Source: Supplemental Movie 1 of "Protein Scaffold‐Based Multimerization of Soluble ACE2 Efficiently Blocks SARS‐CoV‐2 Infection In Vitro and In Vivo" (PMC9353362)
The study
The authors fuse the soluble extracellular part of human ACE2, the receptor for SARS-CoV-2, to scaffold tags (SunTag or MoonTag) meant to bring several ACE2 copies together, and test how these proteins interact with the viral Spike protein and with virus.

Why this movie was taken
It is part of the Spike binding assay. HEK293T cells transfected to display Spike on their surface are incubated with conditioned medium containing v1-sfGFP-MoonTag: soluble ACE2 with four point mutations (v1), superfolder GFP, and the two MoonTag components (a chain of 12 gp41 peptide repeats, and a nanobody that recognises gp41). Green is sfGFP, so it reports where the ACE2 fusion protein is; the cells themselves carry no stated fluorescent label. Single panel, live-cell fluorescence microscopy, 18 frames. Scale bar 100 µm. The frame interval and the exact moment the medium was added are not given. The caption is uninformative; the identification comes from the text.

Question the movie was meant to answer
How is the green fusion protein distributed in the field, and does this change over the course of incubation?

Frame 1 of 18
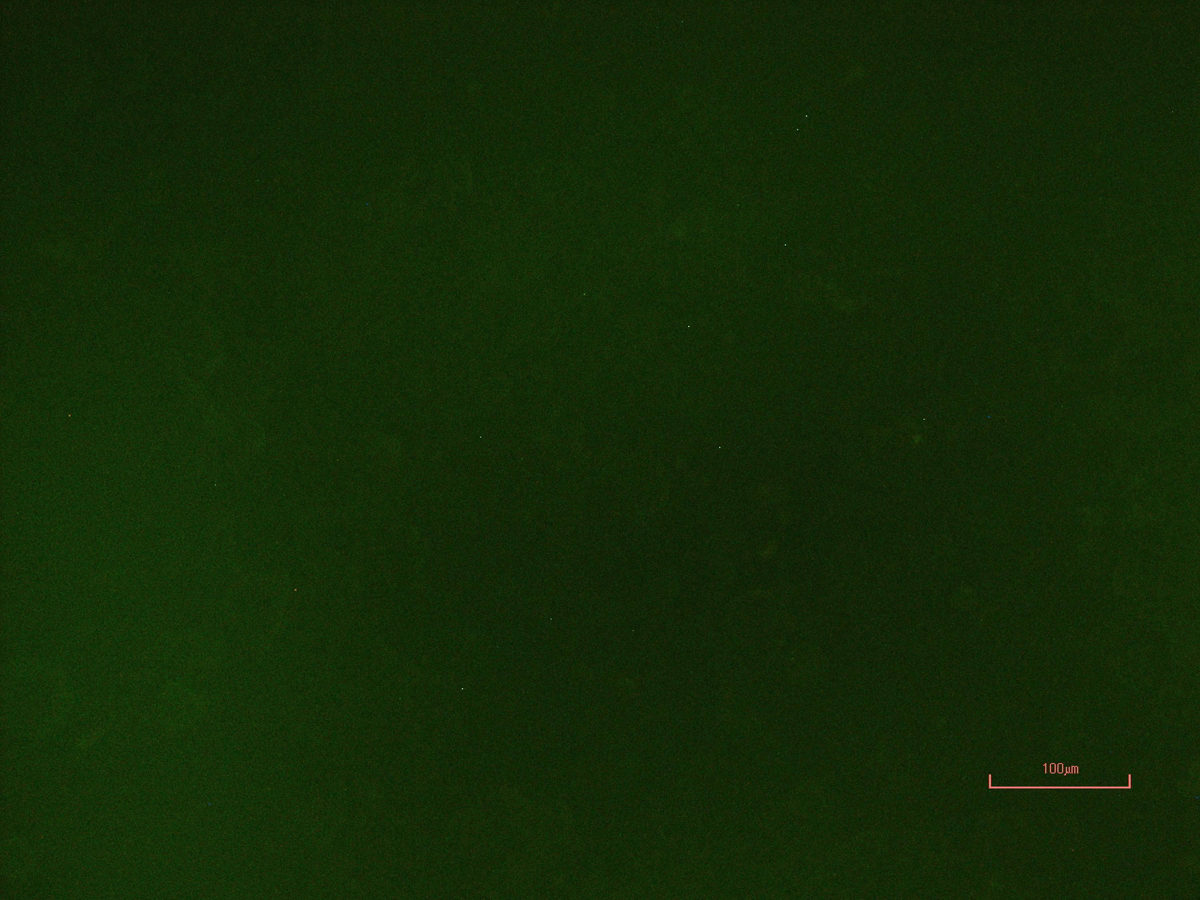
HEK293T cells in this assay play the part of an infected surface: transfection makes them display Spike, the trimeric viral protein whose receptor-binding domains grip ACE2 when they swing up. The ligand is supplied in solution. Soluble ACE2 lacks its membrane anchor, so v1-sfGFP-MoonTag can diffuse through the medium until Spike captures it. The MoonTag should add avidity: each gp41 repeat array offers up to twelve sites for nanobody-bearing ACE2, and a cluster with many ACE2 heads could hold several Spikes at once and let go slowly. Because sfGFP travels with the ACE2, the movie can test whether the protein stays dispersed or gathers on cells.

At this moment the fusion protein shows no clear accumulation on any cell. The sfGFP channel holds only a weak, smooth haze with a few barely brighter, cell-sized smudges, and no membrane outlines. The haze could be unbound protein in the medium, but medium autofluorescence and uneven illumination would look similar, so I cannot say how much ligand is present. The smudges are probably cell autofluorescence or very sparse early binding. The cells carry no label, so their near-invisibility says little about their number or Spike level. This frame serves as the low-signal baseline.

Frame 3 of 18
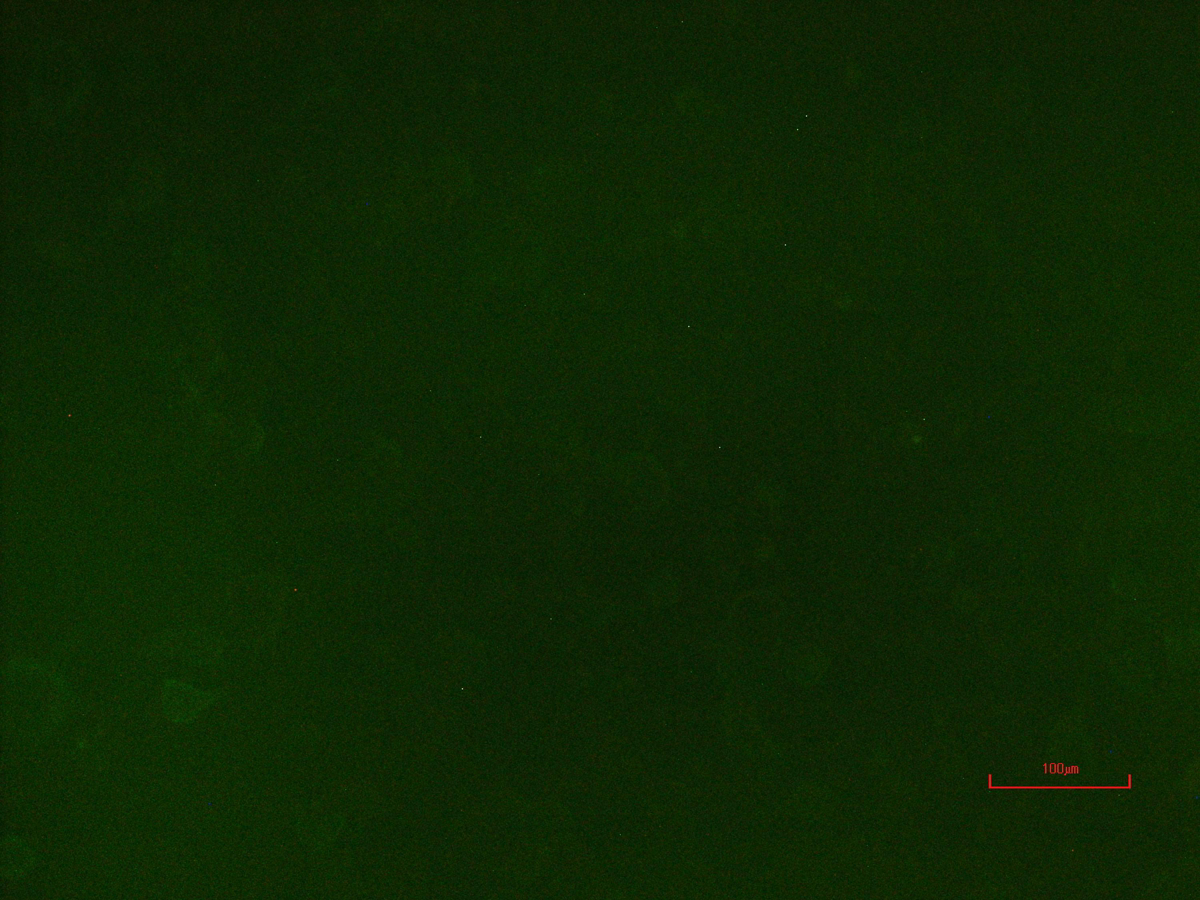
The ACE2 fusion protein is starting to collect on cells, most recognisably on a few but measurably on most of them. One wedge-shaped cell with a tapering end, barely a smudge at baseline, becomes recognisable in frame 2 and has a clearer outline by frame 3. A larger rounded profile beside it and several fainter arcs and discs elsewhere also emerge, and the average cell's excess over the haze roughly doubles. Capture by surface Spike would do this: each bound complex stays put while unbound protein keeps diffusing, so sfGFP builds up at the membrane. The smudge at this cell was therefore more likely early binding than autofluorescence, which should not grow this way.

To the eye most of the field remains indistinct. Transient transfection typically gives uneven expression, so the first visible cells may carry the most Spike, though uneven ligand arrival, cell height and focus could also favour them. The haze darkens slightly, which does not establish ligand depletion. Colour balance shifts after frame 1, but the cells keep gaining from frame 2 to 3, so that shift does not explain the rise. Surface and internalised protein cannot yet be separated.

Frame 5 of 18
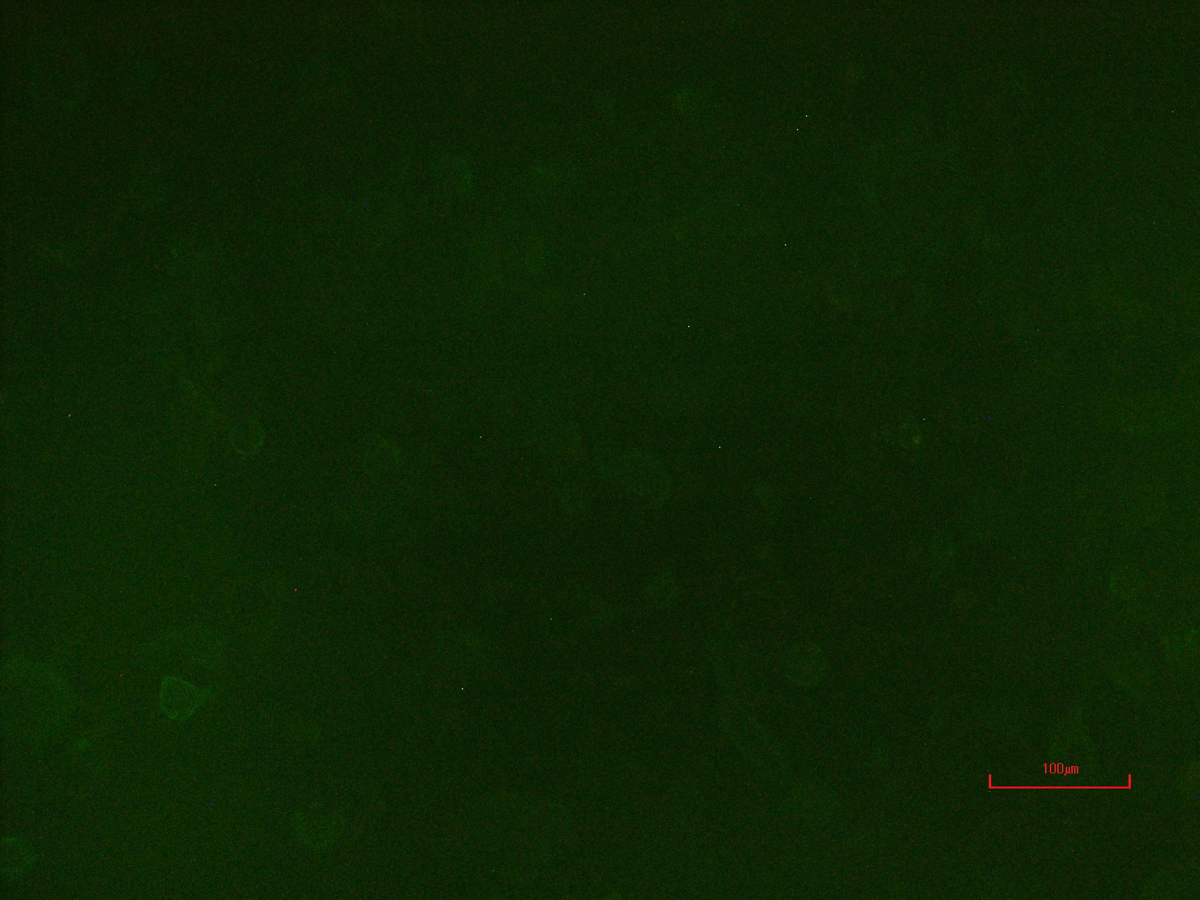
The ACE2 fusion protein now appears to be building up at the cell surface. The wedge-shaped cell develops a continuous rim brighter than its interior by frame 5, and a neighbour that showed only an arc at frame 3 closes into a faint ring. Protein held on a membrane would look like this, because the side walls, seen edge-on, stack more bound sfGFP along the line of sight. A mostly internalised pool should instead give spots or a filled interior, so surface capture by Spike is now the better reading, although some uptake could be hidden at this signal level.

More cells are joining weakly: several discs and partial rings elsewhere become easier to make out, while the large rounded profile gains little. Unequal Spike levels probably explain this spread. The haze dims further, which could reflect ligand depletion, bleaching or image rendering; a small focus change could also sharpen the rims, but would not readily explain the wedge cell's gain over several frames.

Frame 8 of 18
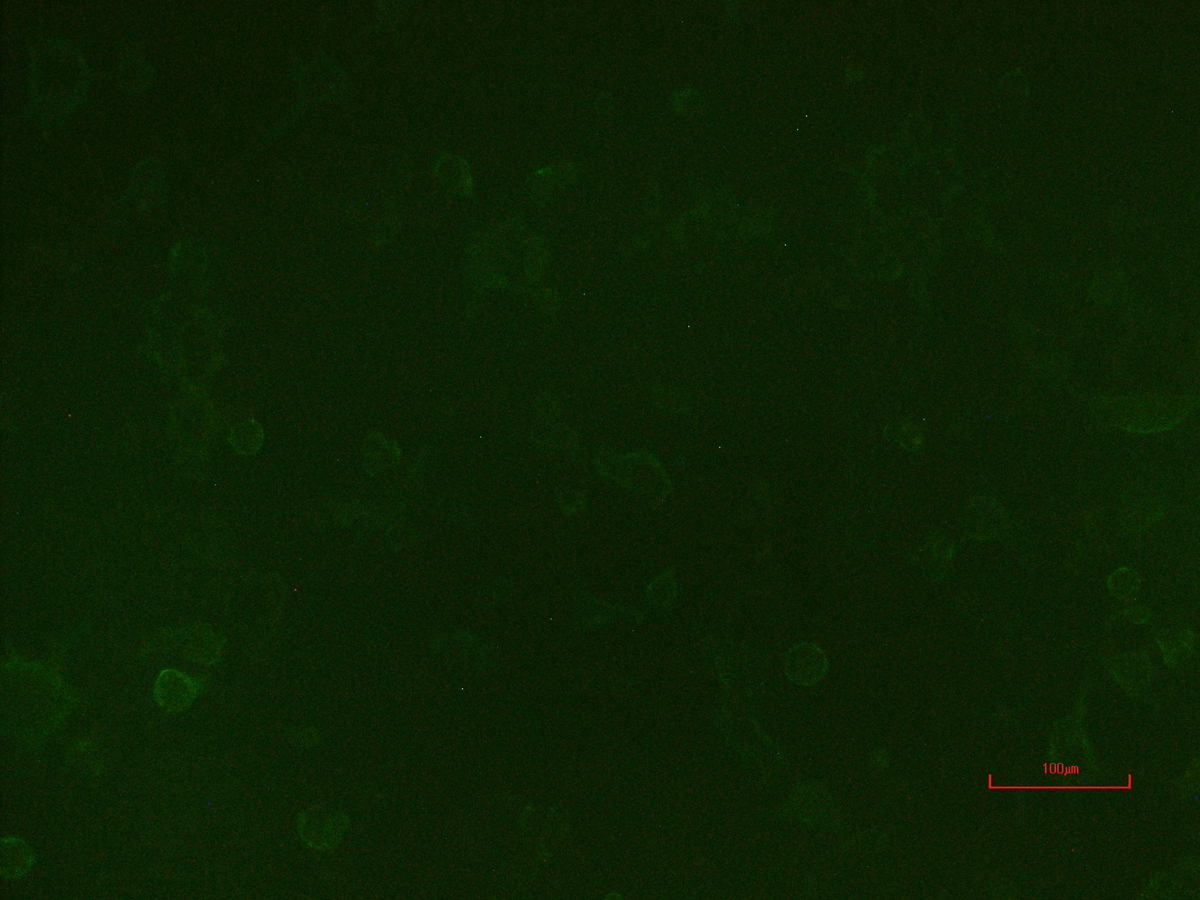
Capture of the ACE2 fusion protein now extends across the population, as expected if many cells display Spike and fill at different rates. Discs and arcs that were barely visible at frame 5 become rings, and flatter, irregular cells and clusters appear among them. The wedge-shaped cell gains in each frame and keeps the strongest rim around a dimmer interior, so bound protein still seems mostly at the plasma membrane. The large profile beside it, which had lagged, now brightens with a ragged edge.

Many cells sharpen together between frames 6 and 7, then change little by frame 8. Independent binding should be more gradual, so a focus shift probably contributes to that step. The wedge cell's steadier rise is better evidence for accumulation.

Some cells hold sfGFP unevenly, as a one-sided crescent or a short, bright streak at the edge. MoonTag arrays cross-linking Spike could cause this, but so could membrane folds or cell contacts. Without a non-Spike control, Spike dependence remains an inference.

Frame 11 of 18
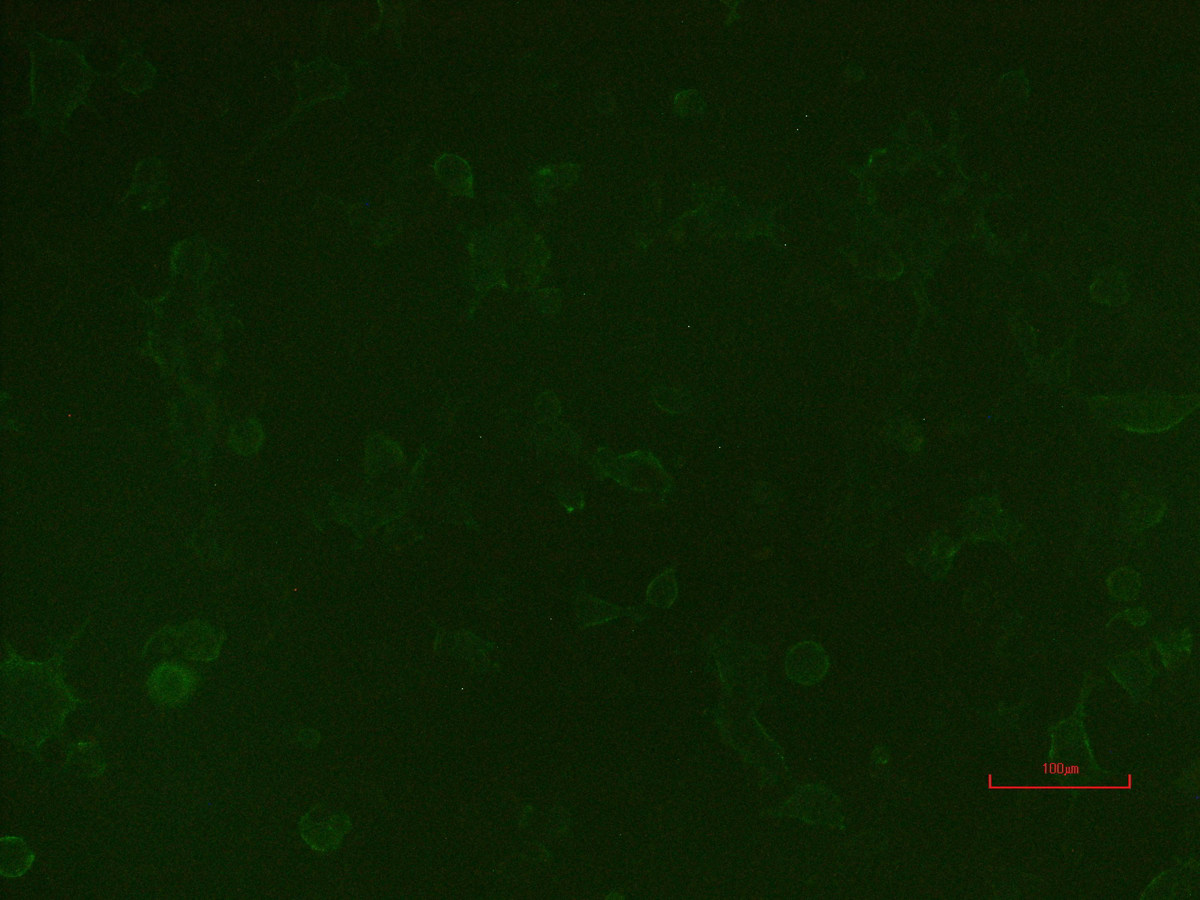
The ACE2 fusion protein now outlines spread, adherent cells, including their thin protrusions, so capture is not limited to rounded cell bodies. The large cell beside the wedge-shaped one shows a spiky, bright-edged margin, and other cells reveal long tapering processes, mostly by frame 10, which then brighten further. Spike moving throughout the plasma membrane would place binding sites on these extensions, and their thin, folded membrane probably concentrates the signal.

The wedge-shaped cell meanwhile draws in its tapered end and rounds up against its lobed neighbour. Its crisp rim softens into a broad ring with a halo, and its centre brightens relative to the rim. This is not loss of ligand, because its total sfGFP rises by about a third. A cell that rounds up stands taller, so more bound membrane lies above and below the focal plane. Flat cells sharpen at the same time, so a shift of focus toward the substrate probably adds to the blur. Uptake could also fill the centre, but no distinct internal spots stand out there.

Nearly every cell gains over this interval, by about a third on average when the signal is summed over the whole cell. Focus alters sharpness more than such a sum, so capture is probably still proceeding, although brightness is not calibrated to the number of molecules.

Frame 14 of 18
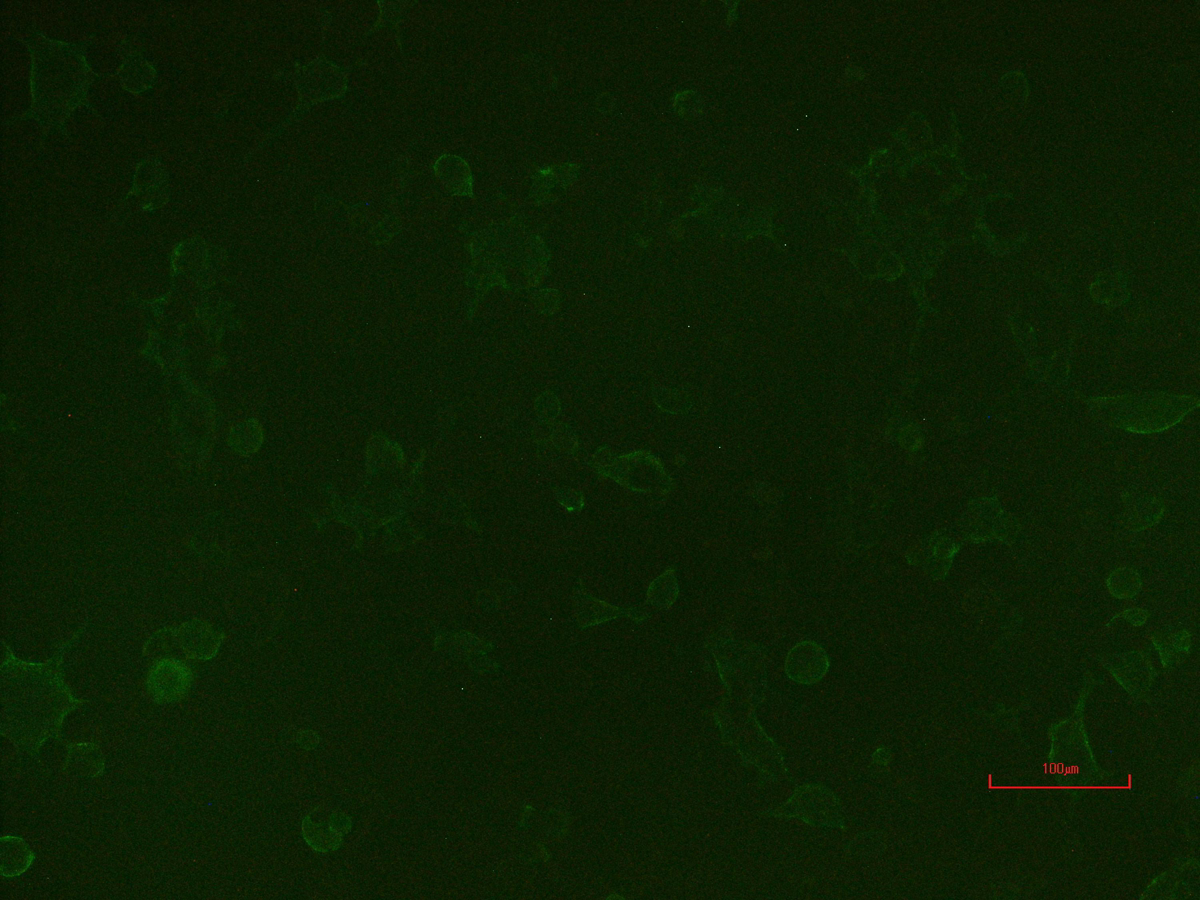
The ACE2 fusion protein keeps building up on the cell surfaces it already marked, more slowly than before. Nearly every cell gains, by about 15% on average over this interval, while the haze between cells goes on falling. Spread cells keep their outlined margins and processes, and the spiky cell's edge becomes brighter and crisper. A small neighbour with a bright patch on one side acquires a more complete outline. Continued capture would do all this, with slight focus or shape change sharpening the edges. Bleaching alone would dim bound sfGFP, so it cannot produce the rise, though it may make the rise look smaller.

The once wedge-shaped, now rounded cell keeps a broad ring around a somewhat dimmer centre, and both brighten together. Its earlier softening was therefore not net loss, and its blurred ring is better explained by a tall, rounded cell lying partly out of focus.

Other round cells still show a rim about twice as bright as their middle, which favours protein held at the plasma membrane. A few small dots appear just inside the spiky cell's margin; membrane folds and endosomes would look alike here. Continued gain shows that capture still exceeds release, but it does not show how slow release is.

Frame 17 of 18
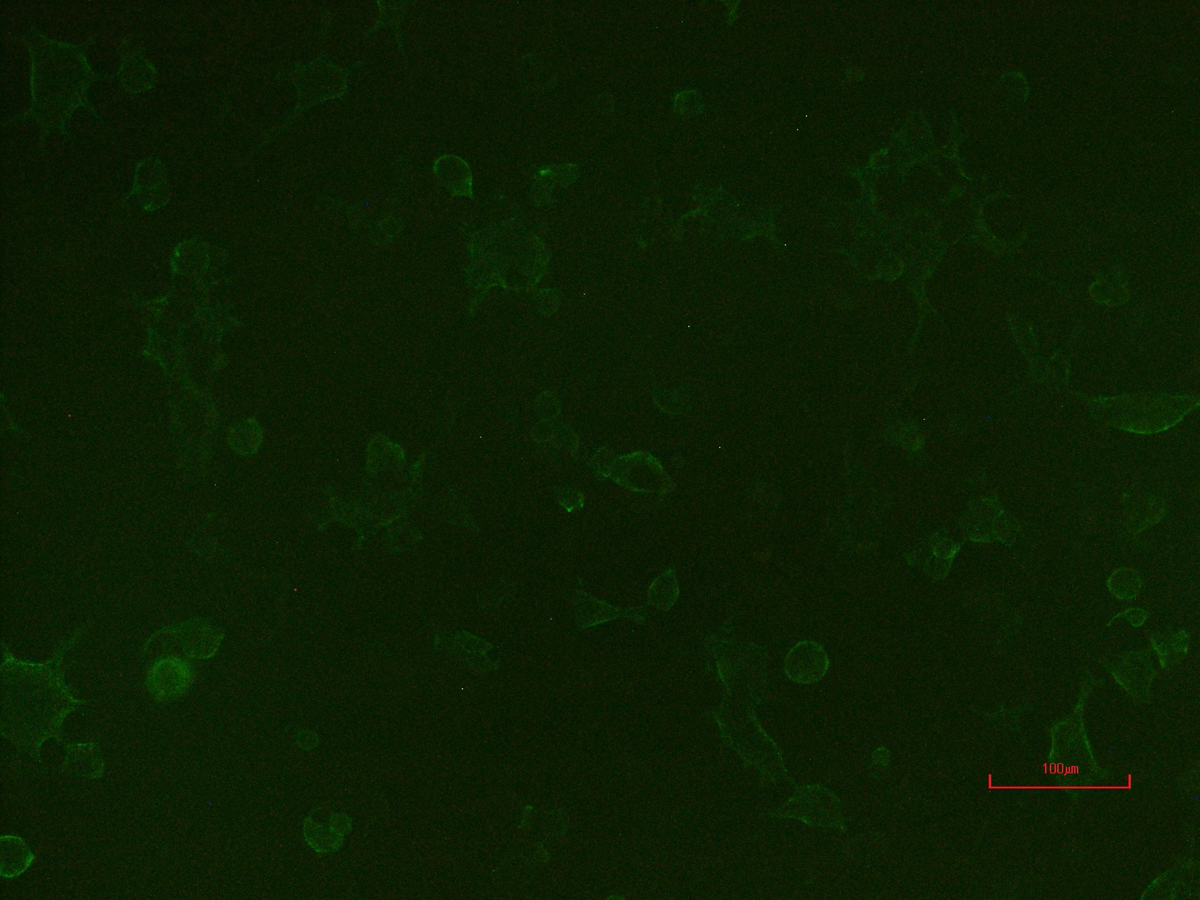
The ACE2 fusion protein is still accumulating, slowly, in a distribution that no longer changes its layout. Almost every cell is brighter by frame 17, by about 11% on average, including the rounded, formerly wedge-shaped cell with its broad ring and the spiky cell with its outlined margin. Capture therefore continues to outpace release and any bleaching. The slowing could mean that accessible Spike is filling, that free ligand is running down, or that bleaching hides part of the gain.

Branching processes in a cluster of spread cells become easier to trace. One-sided edge crescents and bright patches on small cells mostly persist and brighten in place, as stable membrane regions rich in bound protein would. Their cause stays open: cross-linked Spike, membrane folds and cell contacts remain possible.

Round cells keep bright rims around dimmer middles, so the bound pool still appears largely at the surface. The dots just inside the spiky cell's margin become clearer, roughly in step with the cell's overall brightness. That fits more ligand on the same folded membrane, but some uptake into endosomes cannot be excluded at this resolution.

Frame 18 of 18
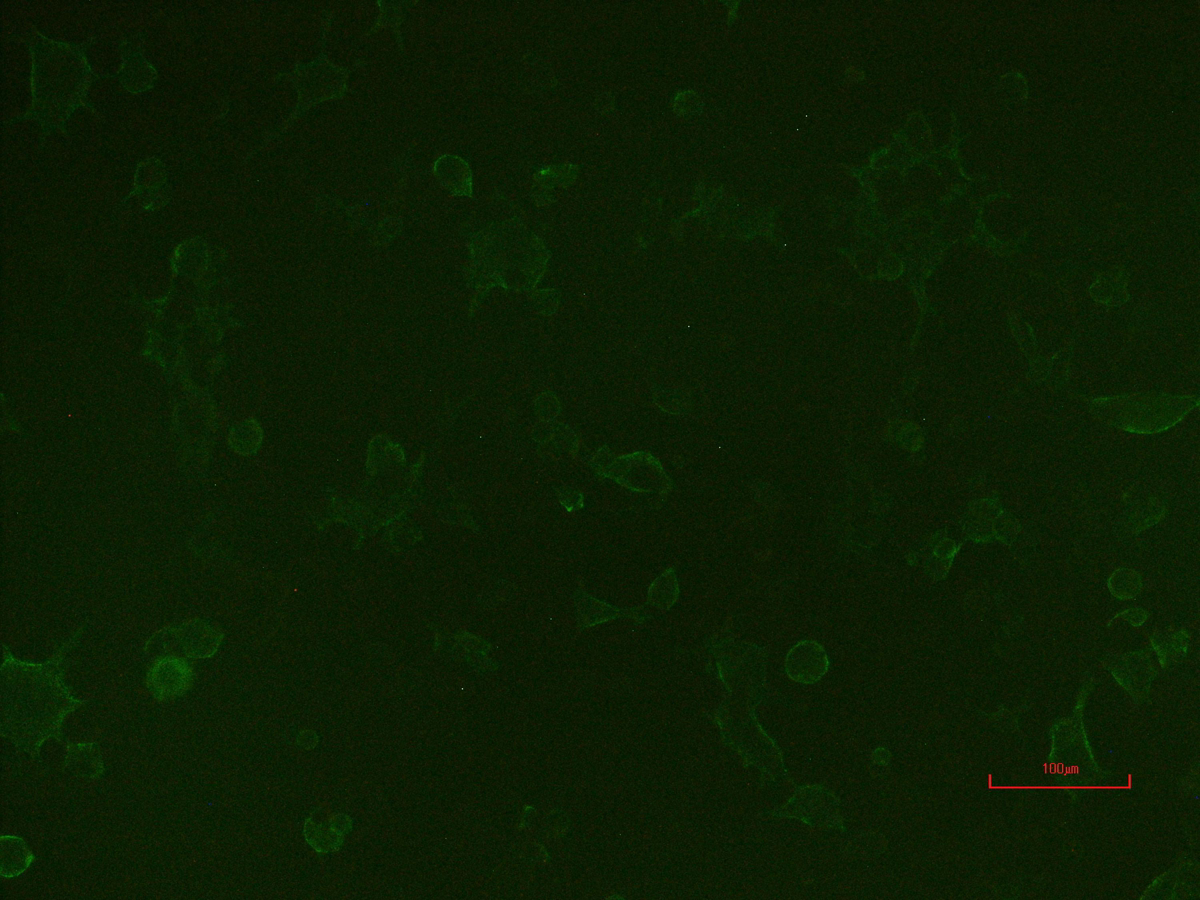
The ACE2 fusion protein ends the movie still held on the cell surfaces it marked earlier, with only a slight further gain over this last interval: about three quarters of the cells brighten, by 2–3% on average. The spiky cell and other spread cells keep their outlined margins, and round cells keep their rings. The fine processes of the branching cluster shift little. So small a step could be slow capture or slight focus drift, and it fits the slowing seen over the preceding frames.

Across the movie, sfGFP goes from a featureless haze to outlines on many cells. The layout is mostly set by about frame 10, but nearly every cell goes on brightening, by roughly a third from frame 11 to the end, while the haze darkens. This is a slowing rise rather than a plateau. Capture by Spike, prolonged by multivalent MoonTag contacts, is the likely cause, but without Spike-negative cells, a monomeric ACE2 comparison or a washout, the movie cannot prove Spike dependence or slow release. An unknown frame interval, possible bleaching and some change of focus prevent reading a binding rate. Rims stay brighter than cell centres on clear round cells, so substantial uptake is not evident, though a few dots inside one spread cell are unresolved.

